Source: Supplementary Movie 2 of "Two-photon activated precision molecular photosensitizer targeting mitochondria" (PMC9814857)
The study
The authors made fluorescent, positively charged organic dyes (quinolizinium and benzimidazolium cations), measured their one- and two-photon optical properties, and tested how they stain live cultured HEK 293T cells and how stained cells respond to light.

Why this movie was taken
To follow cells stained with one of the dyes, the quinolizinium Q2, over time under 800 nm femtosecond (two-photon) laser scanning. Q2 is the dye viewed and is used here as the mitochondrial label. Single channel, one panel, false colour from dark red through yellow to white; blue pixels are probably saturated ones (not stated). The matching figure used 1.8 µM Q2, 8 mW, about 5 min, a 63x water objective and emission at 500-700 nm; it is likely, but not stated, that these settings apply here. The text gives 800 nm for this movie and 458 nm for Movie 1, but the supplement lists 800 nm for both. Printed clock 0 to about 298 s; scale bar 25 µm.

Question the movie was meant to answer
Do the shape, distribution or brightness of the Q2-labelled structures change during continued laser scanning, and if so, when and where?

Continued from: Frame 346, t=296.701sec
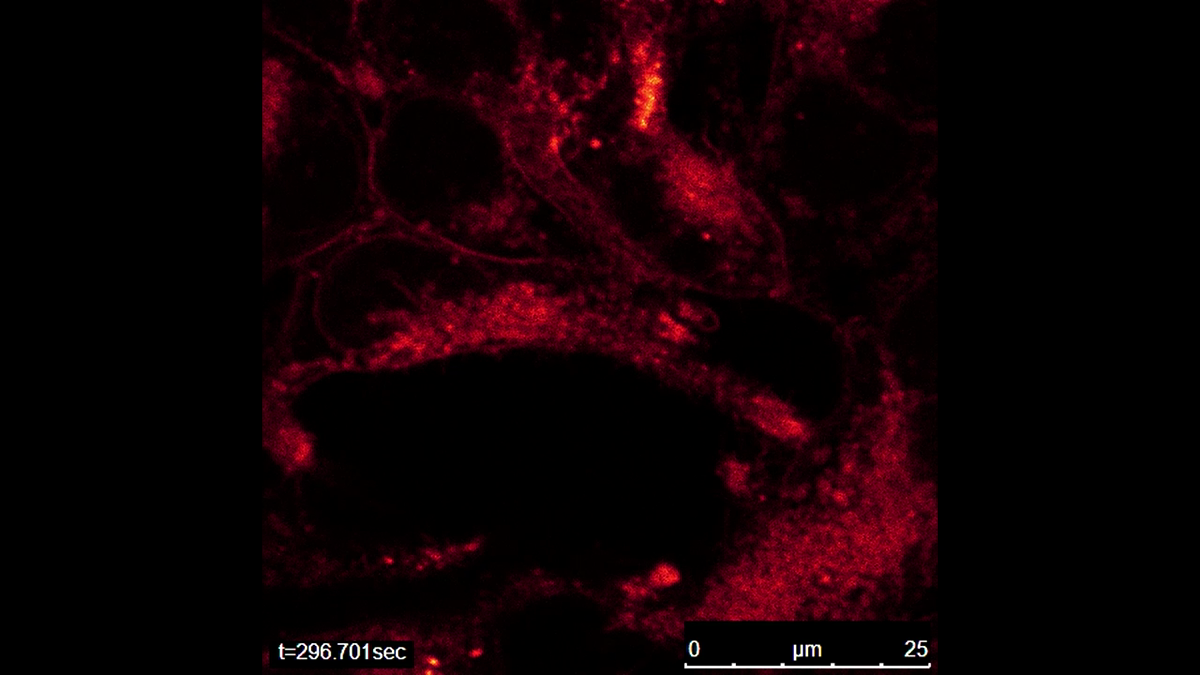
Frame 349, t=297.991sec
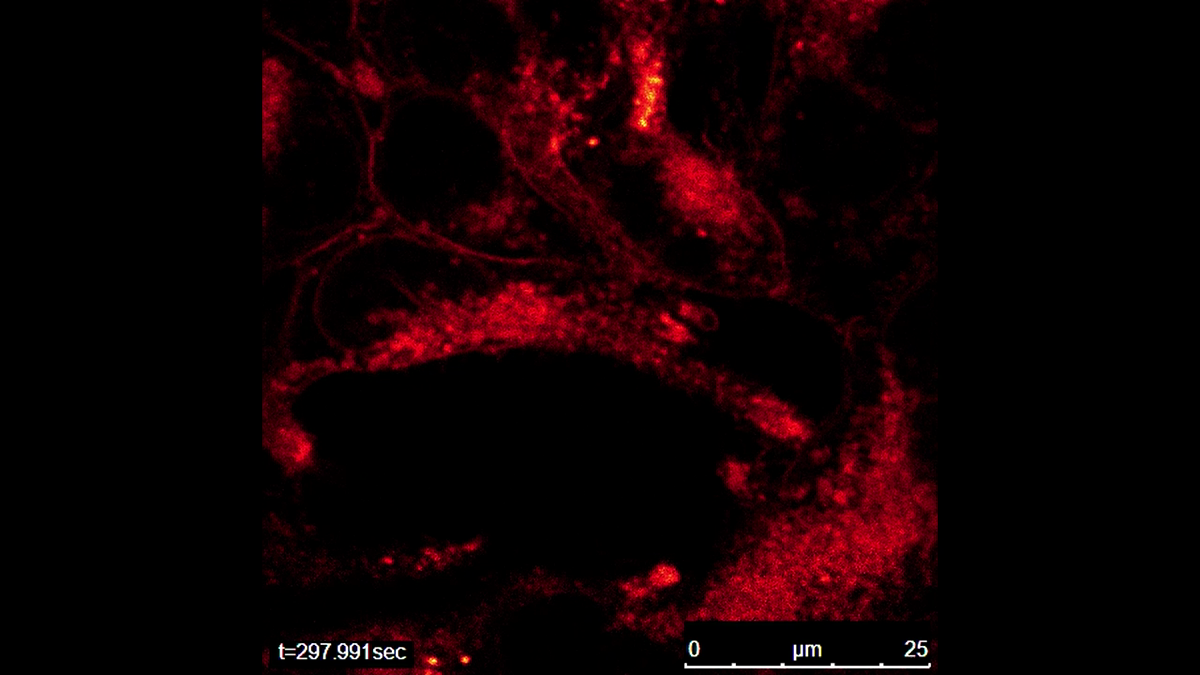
The cells stay on the plateau in these last 1.3 s, and Q2 does not visibly redistribute. The slightly stronger contrast appears across the whole field at once, while the faintest areas become darker, so it is probably a video-encoding step rather than dye uptake.

A few small bodies are still moving. A bright granule at the lower edge shifts by about 1 µm, which would suit motor-driven transport or passive jostling, though encoding lag makes its speed unreliable. The curved chain of spots beside the upper central file largely persists, while a faint curl at the file's edge is no longer visible. The hollow ring persists, which fits a vesicle or bleb.

Over the whole scan, mitochondria changed from sharp rods and granules to mostly diffuse stain, region by region and not simply cell by cell. That fits light-induced depolarisation and damage with Q2 leakage, plus some bleaching. The authors state that irradiation without Q2 causes no damage, which implicates the dye, but that control is not shown and no potential reporter was used, so depolarisation remains inferred. Plasma membrane contours persist and nuclear interiors look mostly dark.

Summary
In living HEK 293T cells, mitochondria start out holding Q2, a cation probably drawn in by their negative-inside membrane potential. At 0 s they are sharp short rods and granules. Little changes until about 15 s; from about 18 s rods and granules lose contrast, and haze appears by 38.7 s, while the nuclear envelope and plasma membrane of the cell above the gap become clearer. The upper central file, the middle of that cell and the far side of the crowded cell lose half of their granular contrast within about 30-45 s; the crowded cell's side facing the gap and the other cell's tapering end take 70 s or more, and that end keeps half of its brightness loss for after about 150 s. Some granules brighten from about 115-120 s, peak by about 173 s in one group, and weaken by about 200 s. By 258 s most bright punctate stain is gone, and the diffuse stain changes little to 298 s. Light-excited Q2 probably generates reactive oxygen that damages and depolarises mitochondria, releasing dye; the related dye TMRM is known to act this way under laser light (PMC9146742). Bleaching probably adds to the dimming. Neither potential nor oxidation was measured here.

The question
Yes: shape, distribution and brightness all change. Rods become fewer and shorter mainly by 38.7 s, without measurable widening (compare 0 and 38.7 s). Q2 shifts from discrete organelles to diffuse cytoplasmic stain, with a local gain at membranes, and the change spreads unevenly within and between cells until about 258 s (compare 64.5, 180.6 and 258 s). Overall brightness is nearly flat for about 20 s, falls fastest until about 65 s, then slowly. The movie shows these changes clearly but only partly answers what they mean: focus drift or bleaching could contribute and no potential reporter was used. The authors state that irradiation without Q2 causes no damage, but do not show it. The contrast change at 297.991 s is probably an encoding step.

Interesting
First, neighbouring regions of the same cell fail more than a minute apart, while the early regions of different cells fail together. Local dye load, organelle packing or light dose could explain this better than differences between whole cells. I am confident of the asynchrony, not its cause. Mapping starting Q2 beside an oxidation sensor, with and without antioxidants, would test it.

Second, granules along the upper central file and in the right part of the cell above the gap brighten after 115 s, then fade. They could be polarised mitochondria or lysosomes taking up released dye, or dye losing self-quenching, as happens when TMRM leaves mitochondria (PMC3587568). Confidence is low, since focal movement could mimic this. Z-stacks with lysosome and mitochondrial protein markers, plus fluorescence lifetime, would separate these.

Third, nuclei stay nearly dark here; only the cell above the gap shows a clear, still faint, gain. In the companion movie of Q2-stained cells, nuclear interiors brighten severalfold within about 50 s and nucleoli stand out. Q2 can therefore probably enter nuclei and fluoresce there, so these cells may simply release less free dye or bind more of it outside the nucleus. Another cationic photosensitiser moves from mitochondria to nucleoli under light (PMC8061408). Depolarising unscanned cells with FCCP, at matched dye loads, would test this.

